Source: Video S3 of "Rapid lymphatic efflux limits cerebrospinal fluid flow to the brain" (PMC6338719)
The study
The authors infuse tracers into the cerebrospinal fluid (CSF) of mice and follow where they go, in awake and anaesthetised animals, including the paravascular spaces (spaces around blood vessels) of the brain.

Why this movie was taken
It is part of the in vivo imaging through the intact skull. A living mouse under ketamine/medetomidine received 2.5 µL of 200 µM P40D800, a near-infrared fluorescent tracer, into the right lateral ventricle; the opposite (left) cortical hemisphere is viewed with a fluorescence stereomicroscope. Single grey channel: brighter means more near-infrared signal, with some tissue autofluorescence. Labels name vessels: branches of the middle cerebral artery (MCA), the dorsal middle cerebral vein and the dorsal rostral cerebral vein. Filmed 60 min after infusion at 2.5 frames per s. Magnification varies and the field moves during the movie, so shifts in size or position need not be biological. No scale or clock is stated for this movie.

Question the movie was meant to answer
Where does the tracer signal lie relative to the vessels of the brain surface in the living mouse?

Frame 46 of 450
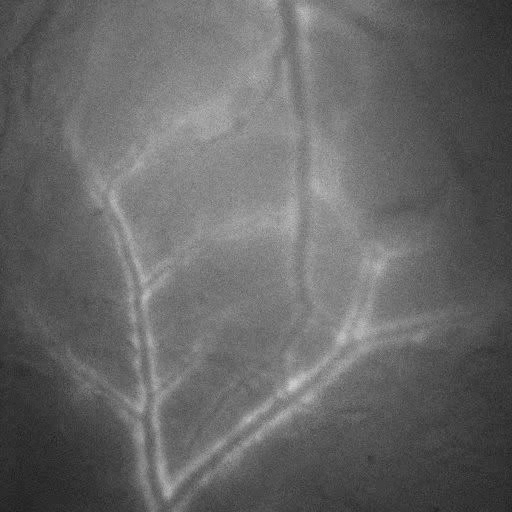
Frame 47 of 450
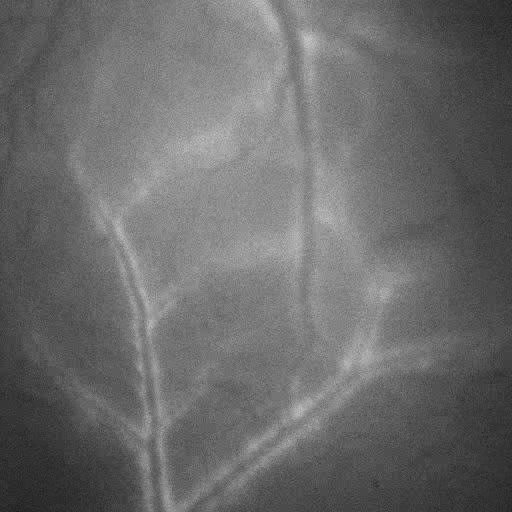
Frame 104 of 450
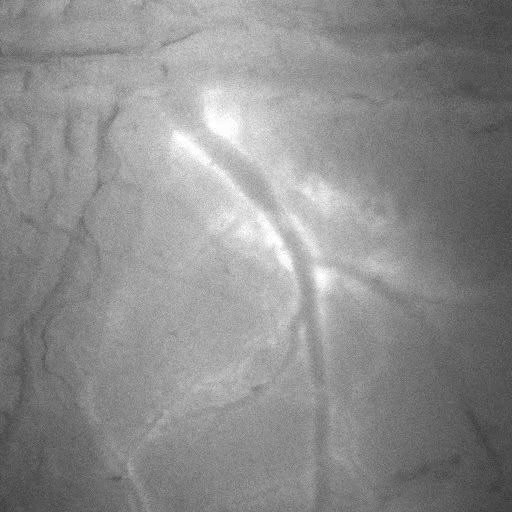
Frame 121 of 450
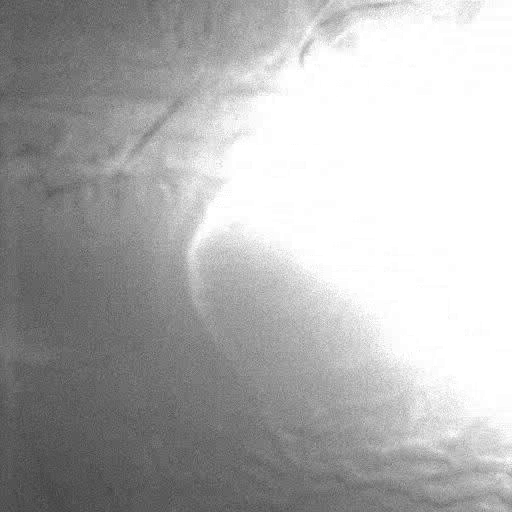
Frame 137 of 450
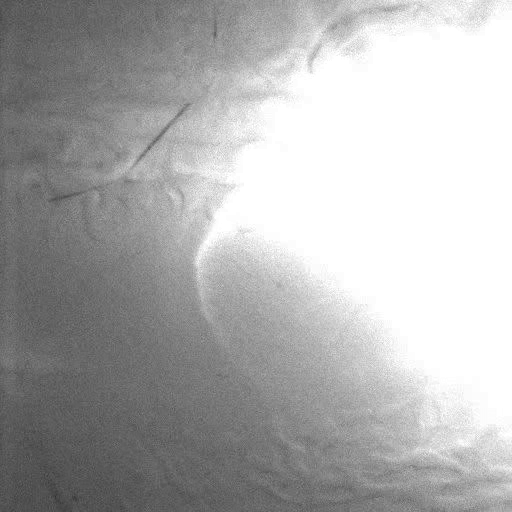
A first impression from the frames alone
The perivenous bands are brightest at the vein's midline end, then stop bluntly while the dark vein seems to continue. Seen: both flanking bands reach their greatest brightness near the midline and end as rounded tips. Only a faint dark continuation runs into the midline strip, and no bright band turns along that strip. The tips look the same about 80 s later. Established: cortical veins pierce the arachnoid here as bridging veins to reach the dural sinus, and later work describes arachnoid cuffs around bridging veins where CSF can meet the dura. Inference: the tips may mark the end of the subarachnoid sleeve, a place where tracer collects before leaving or being held back. Alternatives are masking by thicker bone or sinus blood, or a simple CSF pocket. The notes mention an exit route but not the blunt paired endings.

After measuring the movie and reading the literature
Tracer beside a brain vein fades near midline
In one living mouse, the bright fluid tracer on both sides of one large brain-surface vein falls off steeply just before the midline while the dark vein carries on, but the movie cannot tell whether the fluid space ends there or is hidden from view.

This is one vein end in one mouse, seen on two visits. The tests that would show why the tracer stops there cannot be run on these files, and the one depth test tried had no power. The cause is therefore untested.

Cortical veins leave the brain surface near the midline to reach the superior sagittal sinus (established anatomy). The first reader saw the tracer bands beside the dorsal middle cerebral vein become brightest there and stop bluntly while the dark vein continued.

The fall is real. In frames 100-107 the left band drops from 243 to 193 grey levels over about 24 px and the right from 252 to 189 over about 48 px, while a faint dark vein continues towards the midline strip. It is still there in frames 308-313.

Parts of the description do not hold. The tips are not uniquely bright: they tie with the band further out and a tributary junction, in a display that clips up to 35% of right-tip pixels, and in later, dimmer frames the outer band is brighter (219 against about 200). They are not a matched pair: the left is a narrow tip, the right a broad patch reaching almost to the midline. A faint ridge may even carry on past the left tip, though it is little above the texture.

Several readings remain. In the one perfused mouse of Movie S7, perivenous tracer joins a bright midline strip, and skull-off brains in Fig. 3a have a bright midline line. These suggest that tracer may be present but deeper or hidden in the living view. But both are post-mortem, and the paper itself shows that tracer spreads after death. The left tip also stops about 40 px short of the strip, beside rather than beneath the vein, which speaks against simple covering. I put a geometric or optical ending at about 45%, a true end of the fluid sleeve at about 33%, and ordinary fluid pockets at about 18%. Against a general rule, the dorsal rostral vein in the same movie has no such tip (0 of 1), and none of three other movies shows one.

The source paper reports tracer along this vein; I found no mention of its ending (Figs. 3, 4, 5 and S2). Arachnoid cuffs at bridging veins are already described (review), as are cystic fluid structures touching these veins in humans. What is left as new is a single through-skull view. Depth-resolved imaging in living mice, then arachnoid barrier staining, would decide it.

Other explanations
1. True end or sharp thinning of the tracer-filled perivenous/arachnoid sleeve (about 33%, inference). For: both flanks fall while background drops only about 7%; fall about as steep as the band's sides; same on both visits; anatomically plausible place. Against: the two ends are staggered and unlike; a faint ridge may continue past the left tip; the rostral vein in the same movie rises to 251 and merges into glow with no tip; no stain, depth or time course.
2. Ordinary CSF pockets at the surface (about 18%). For: equally bright patches lie elsewhere along this vein and at the tributary junction; the right 'tip' is a patch. Against: does not by itself explain both flanks ending.
3. Skull ridge, suture or display artefact (about 4%). Clipping alters apparent brightness, not the ending, which persists in the dimmer frames 308-312. Parallax could not exclude a skull structure: tip residuals 0.5-2.4 px, skull landmarks up to 2.3 px.

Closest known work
Nearest opened: PMC12998060 (passages), a review describing Smyth et al.'s arachnoid cuff exit points, cuff-like arachnoid extensions around bridging veins where CSF may cross. Same kind of site; differs because those are defined by anatomy and passage, which this movie lacks. I did not open Smyth et al. itself. What is left as new is only a through-skull, living-mouse view of one such vein end with unlike tracer endings.
PMC8490263 (passages): human MRI of cystic structures touching bridging veins near the sagittal sinus, and arachnoid sleeves suspending them. Same idea of fluid pockets at the sinus end; human, no CSF-infused tracer.
PMC5681558 (passages): mouse study with the related tracer P40D680; tracer around almost all surface vessels at 1 h, obvious in the subarachnoid space near the superior sagittal sinus, not seen in dural lymphatics there. No such endings in the passages read.
PMC8004496 (passages): review with 'ink cuffs' at arachnoid cul-de-sacs of spinal nerve roots; analogous ending, not at veins.
PMC11291892 (passages): mouse two-photon; perivenous space seen as two triangular spaces beside pial veins, which explains paired bands; no midline ending in the passages read.
PMC6969040 (abstract only): tracer in human parasagittal dura.

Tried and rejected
Unique brightness of the tips: not supported, ties with two other spots, clipped, and lower than the band in frames 308-312. Vein covering the left band: considered, not supported by row positions in a check. Opaque sinus lid as the whole explanation: rejected for the left tip, about 40 px short of the strip. Parallax as depth test: no power. First registration hit its search limit in late frames; replaced by a check. S2 midline profiles: no comparable vein end. No scale is stated, so lengths stay in pixels. Literature searches did not return Smyth et al..

